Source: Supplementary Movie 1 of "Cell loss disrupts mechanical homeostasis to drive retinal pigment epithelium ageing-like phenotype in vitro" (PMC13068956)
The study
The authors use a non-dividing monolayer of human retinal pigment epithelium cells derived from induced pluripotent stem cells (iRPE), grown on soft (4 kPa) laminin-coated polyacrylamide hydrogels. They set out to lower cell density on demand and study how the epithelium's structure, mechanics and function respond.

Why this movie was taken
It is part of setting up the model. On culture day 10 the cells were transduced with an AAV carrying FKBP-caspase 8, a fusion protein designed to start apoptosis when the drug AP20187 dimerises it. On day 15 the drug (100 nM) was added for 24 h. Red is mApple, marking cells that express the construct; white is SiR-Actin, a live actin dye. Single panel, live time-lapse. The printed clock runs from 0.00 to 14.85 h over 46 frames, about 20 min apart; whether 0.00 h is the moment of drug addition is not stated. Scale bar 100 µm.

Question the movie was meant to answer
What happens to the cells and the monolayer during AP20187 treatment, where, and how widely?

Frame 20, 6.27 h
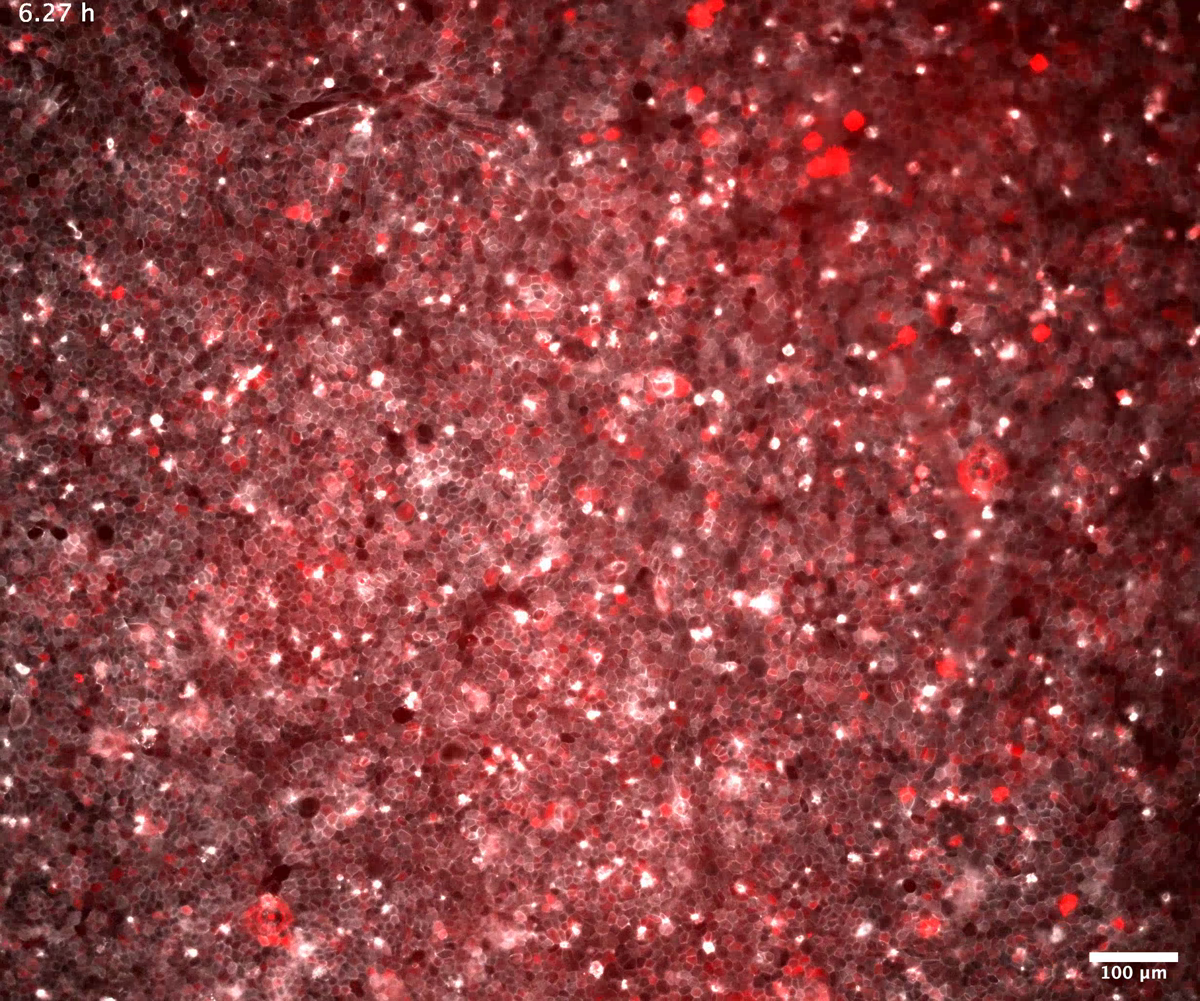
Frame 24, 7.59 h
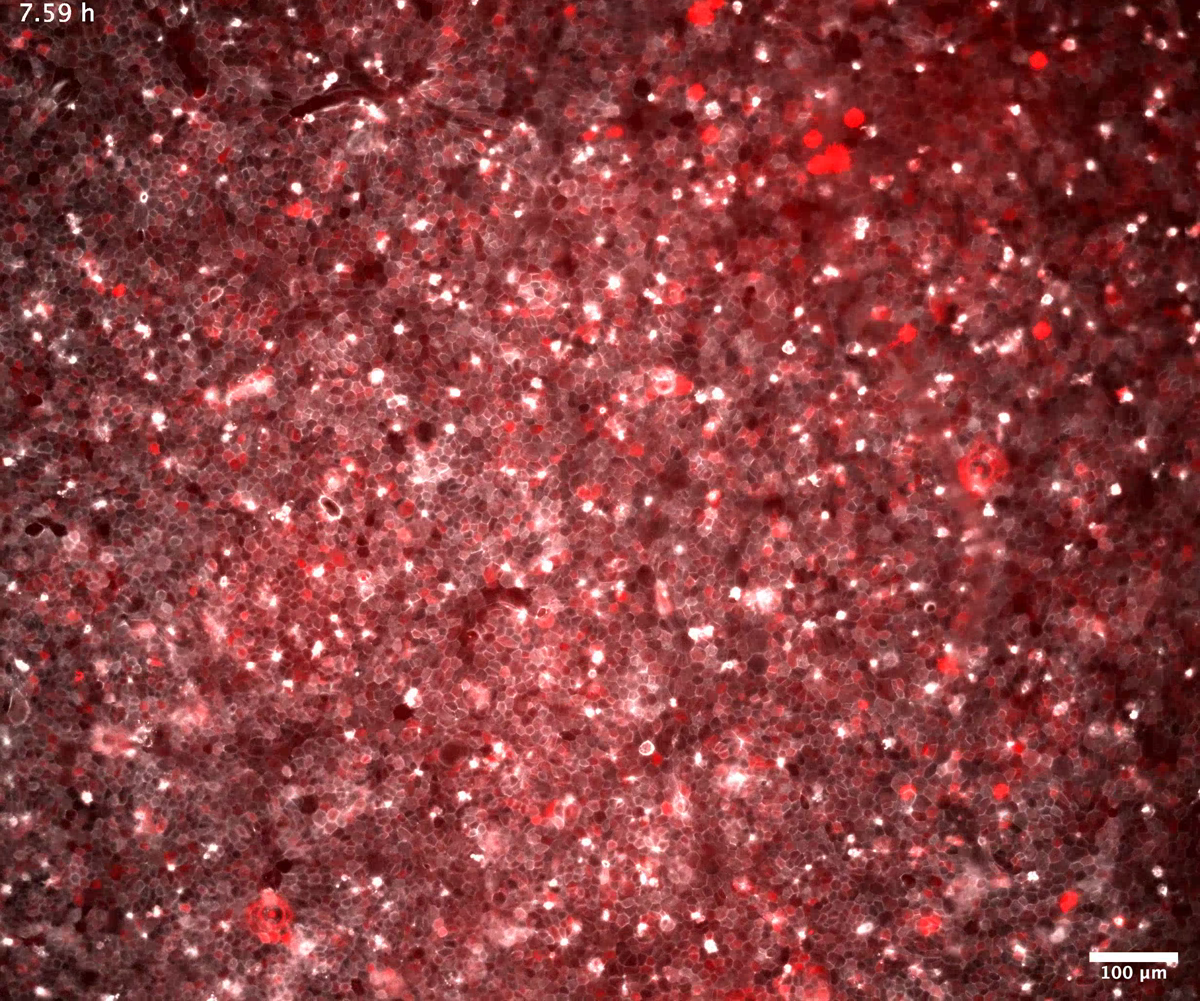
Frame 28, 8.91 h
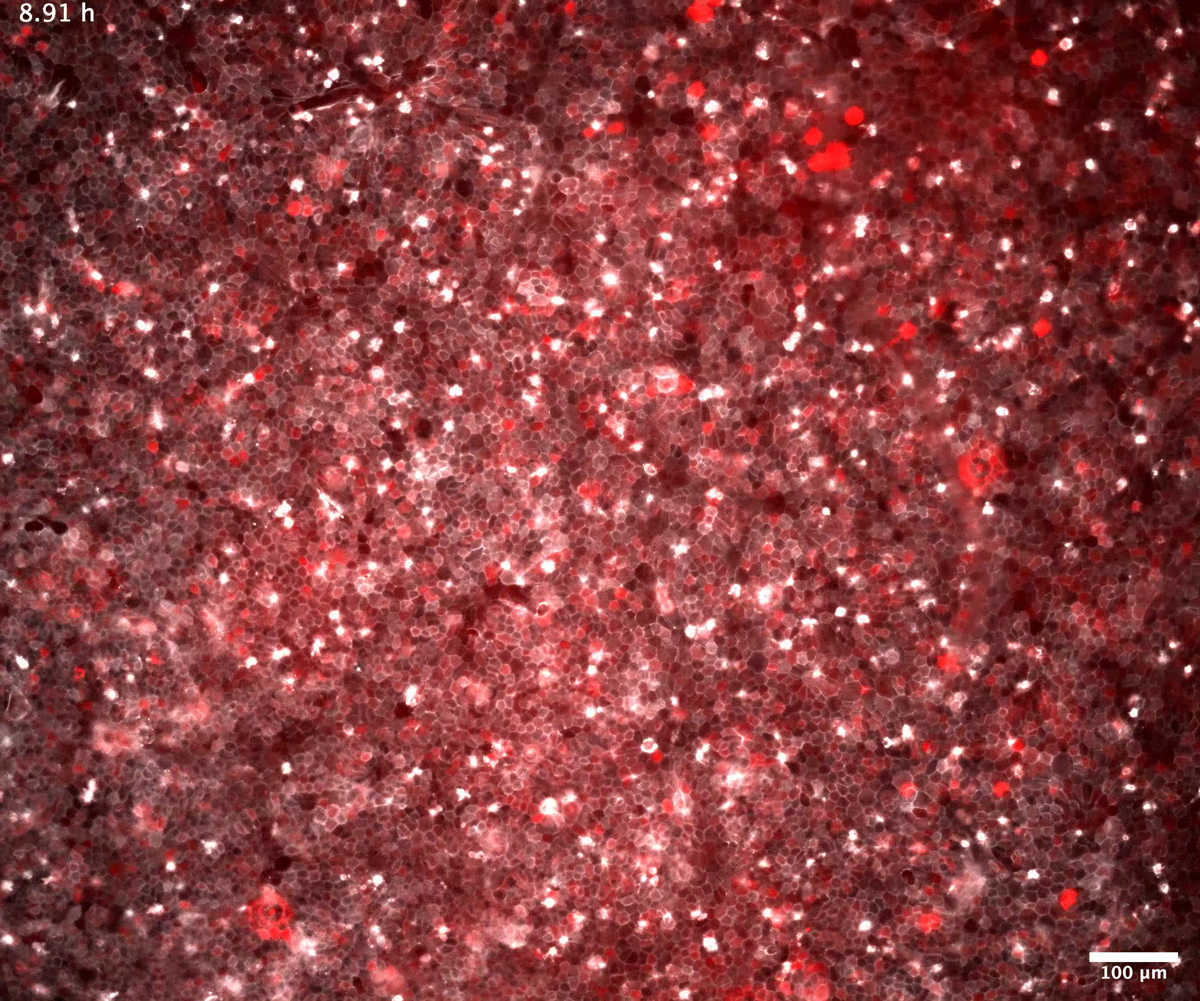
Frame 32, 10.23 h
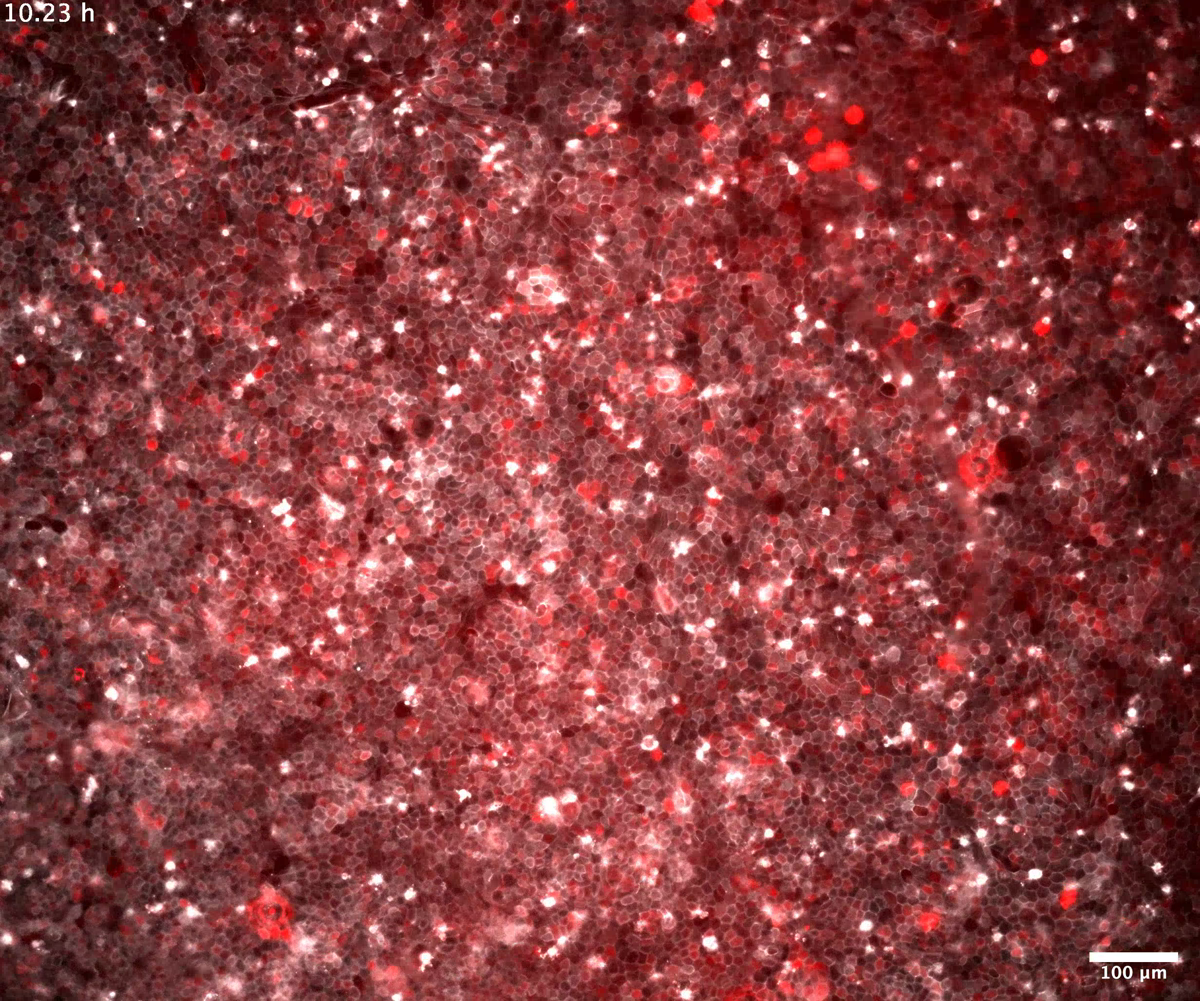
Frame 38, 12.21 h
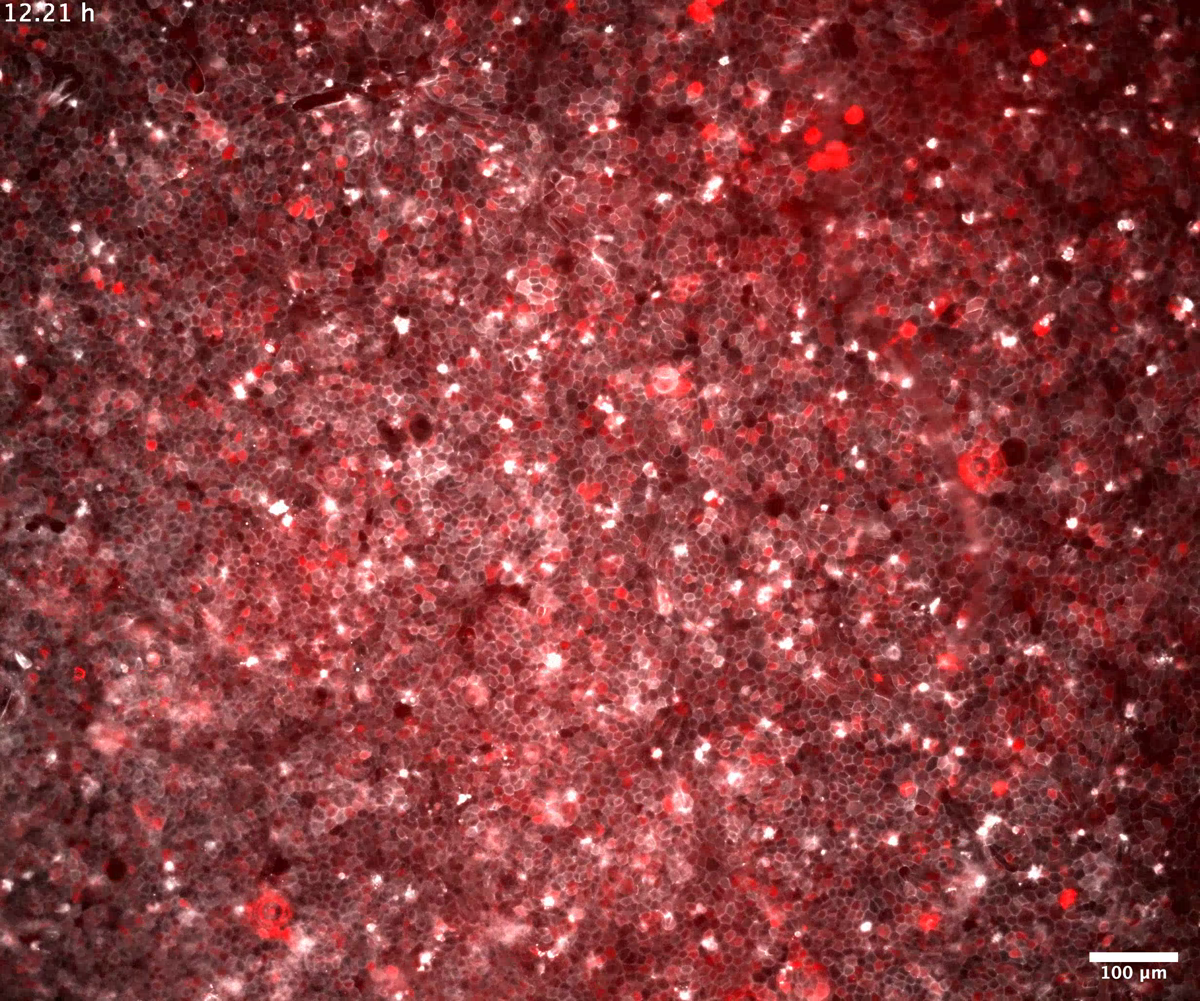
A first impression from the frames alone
Several separate dark areas open within about an hour of each other, just after the body count peaks. Seen: at least four distant dark areas appear or become distinct between about 8.9 and 10.2 h. They are sharp-edged and mostly round. The smallest fades again by about 10.9 h, while the others persist. The deaths themselves show no such synchrony. Inference: a sheet-wide change may have crossed a limit at several weak points, such as accumulated tension after many losses, a fall in adhesion to the gel, or fluid collecting under the sheet. A small focus step could also reveal existing gaps together, so the synchrony must be tested first.

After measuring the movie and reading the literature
Round dark blisters come and go, timing unproven
In one movie of a sheet of retinal support cells during drug-triggered cell death, six clear round dark spaces about 17 to 35 micrometres wide swell and then shrink again; three open within about an hour and a half of each other and three open hours earlier, so a shared trigger is not shown.

The main tests are missing: there is no side view to show what the dark areas contain, no drug-free time-lapse to show whether they need induced death, and no tension or adhesion measure. The claim kept is narrow: in one movie, six clear round dark blisters swell and shrink, and a shared trigger is not shown.

Three of the six open in or near the first reader's window. Beside the mApple disc, a dim patch grows from 199 px at frame 25 to 771 px at frame 32, about 35 µm across, and shrinks to 296 px by frame 46. A small one is detected only at frames 28-34. The upper one opens at frame 31, refills, and re-darkens at frames 45-46. The pair left of centre was there from frame 1.

The other three were missed. Two open at frames 4-5, before the main wave of bright bodies, and one at frame 19. For the six, clustering is no stronger than random onsets would give (p=0.37-0.95 over four windows). Evidence the other way must be stated: adding two weaker cases gives p as low as 0.066, and the sharper second half alone 0.059. A crude detector also fires more often at frames 28-34, though mostly on departing bodies. Six events have little power, and blur before frame 25 may hide openings.

No focus step occurs at frames 28-30, but texture sharpens gradually up to about then in three quadrants, and a 7 µm stage drift comes just before the late three. A small height change is not excluded.

Seen are smooth outlines with a thin actin rim, darkness in both channels, shrinkage in 6 of 6, and cell outlines before and after at three. This favours a space that fills and empties over a tear, most likely a fluid dome or cavity. That is inference. Swollen single cells could explain the smallest, and bodies beside one site and fragments in another leave room for death or tearing there.

Fig. 1 and Supplementary Fig. 1 show extrusion and its bright bodies, and the passages read do not mention dark blisters; Figs 2-6 and Supplementary Figs 2-6 were not opened. The only other movie lasts five minutes. The nearest opened paper, PMC10690596, describes fluid domes that slowly swell and shrink untreated. Only the RPE setting would be new, and only if these are domes.

Verdict: real, reversible and ordinary in kind; the synchrony and its sheet-wide cause are not supported, though not strictly excluded.

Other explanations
1. Sheet-wide tension, adhesion or pressure limit (about 10%). For: A, C, B open at f27-31; lowest p values 0.059-0.085. Against: clear set p=0.37-0.95; 3 of 6 open hours earlier; left pair present from f1. Tension and adhesion untested.
2. Focus or stage change revealing old gaps (about 8%). For: texture sharpens to about f30, A was already dim, and a 7 µm lateral drift comes just before. Against: no step at f28-30; each area grows and shrinks on its own. A small z change is not excluded.
3. Holes or tears left by extruded cells (about 12%). For: bodies beside C, fragments in A. Against: smooth round outline, and F and G open where no body is seen to have just left. Distance to deaths was viewed, not measured.
4. Swollen or vacuolated single cells (about 15%). For: C and E begin from one cell-like outline. Against: A and F reach 31-35 µm, against mean cell area of about 106-120 µm² in Supplementary Fig. 1f, or roughly 12 µm across.

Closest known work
Nearest opened: PMC10690596 (passages). Epithelial domes enclose fluid between monolayer and substrate, form by apicobasal transport and slowly swell or shrink even untreated. Same: local reversible swelling. Differs: not RPE, no induced apoptosis, height measured there but not here. What is left as new: only the setting (iPSC-derived RPE on soft gel during induced apoptosis), and only if these are domes, which is untested.
PMC13469578 (passages): model of holes that heal or persist, citing MDCK holes on soft polyacrylamide. Same: soft gel, transient openings. Differs: flowing sheet and true holes; here outlines are round and rimmed.
Search abstracts only: PMC6934680 (pressure 100-300 Pa in domes and lumens); PMC9050750 (kidney epithelium pumps fluid to the basal side); PMC3166283 (fluid absorption by human fetal RPE).
Searches for RPE domes in culture returned no time-lapse match.

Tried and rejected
Threshold counts of dark regions follow illumination and texture. Automated onset detectors mostly pick up bright bodies leaving and dim edges; for the record their score>=1.1 rate was 1.06 per frame at f5-23, 5.00 at f28-34 and 3.55 at f35-45, which leans toward the first reader but cannot be read as blisters. Round-region tracking gave 121 tracks, 16 candidates after filtering; it recovered A, E, F, G, but missed B and C, so small or brief blisters are under-counted. Onsets were screened by eye, not blinded. No repeated frames, and no focus step.

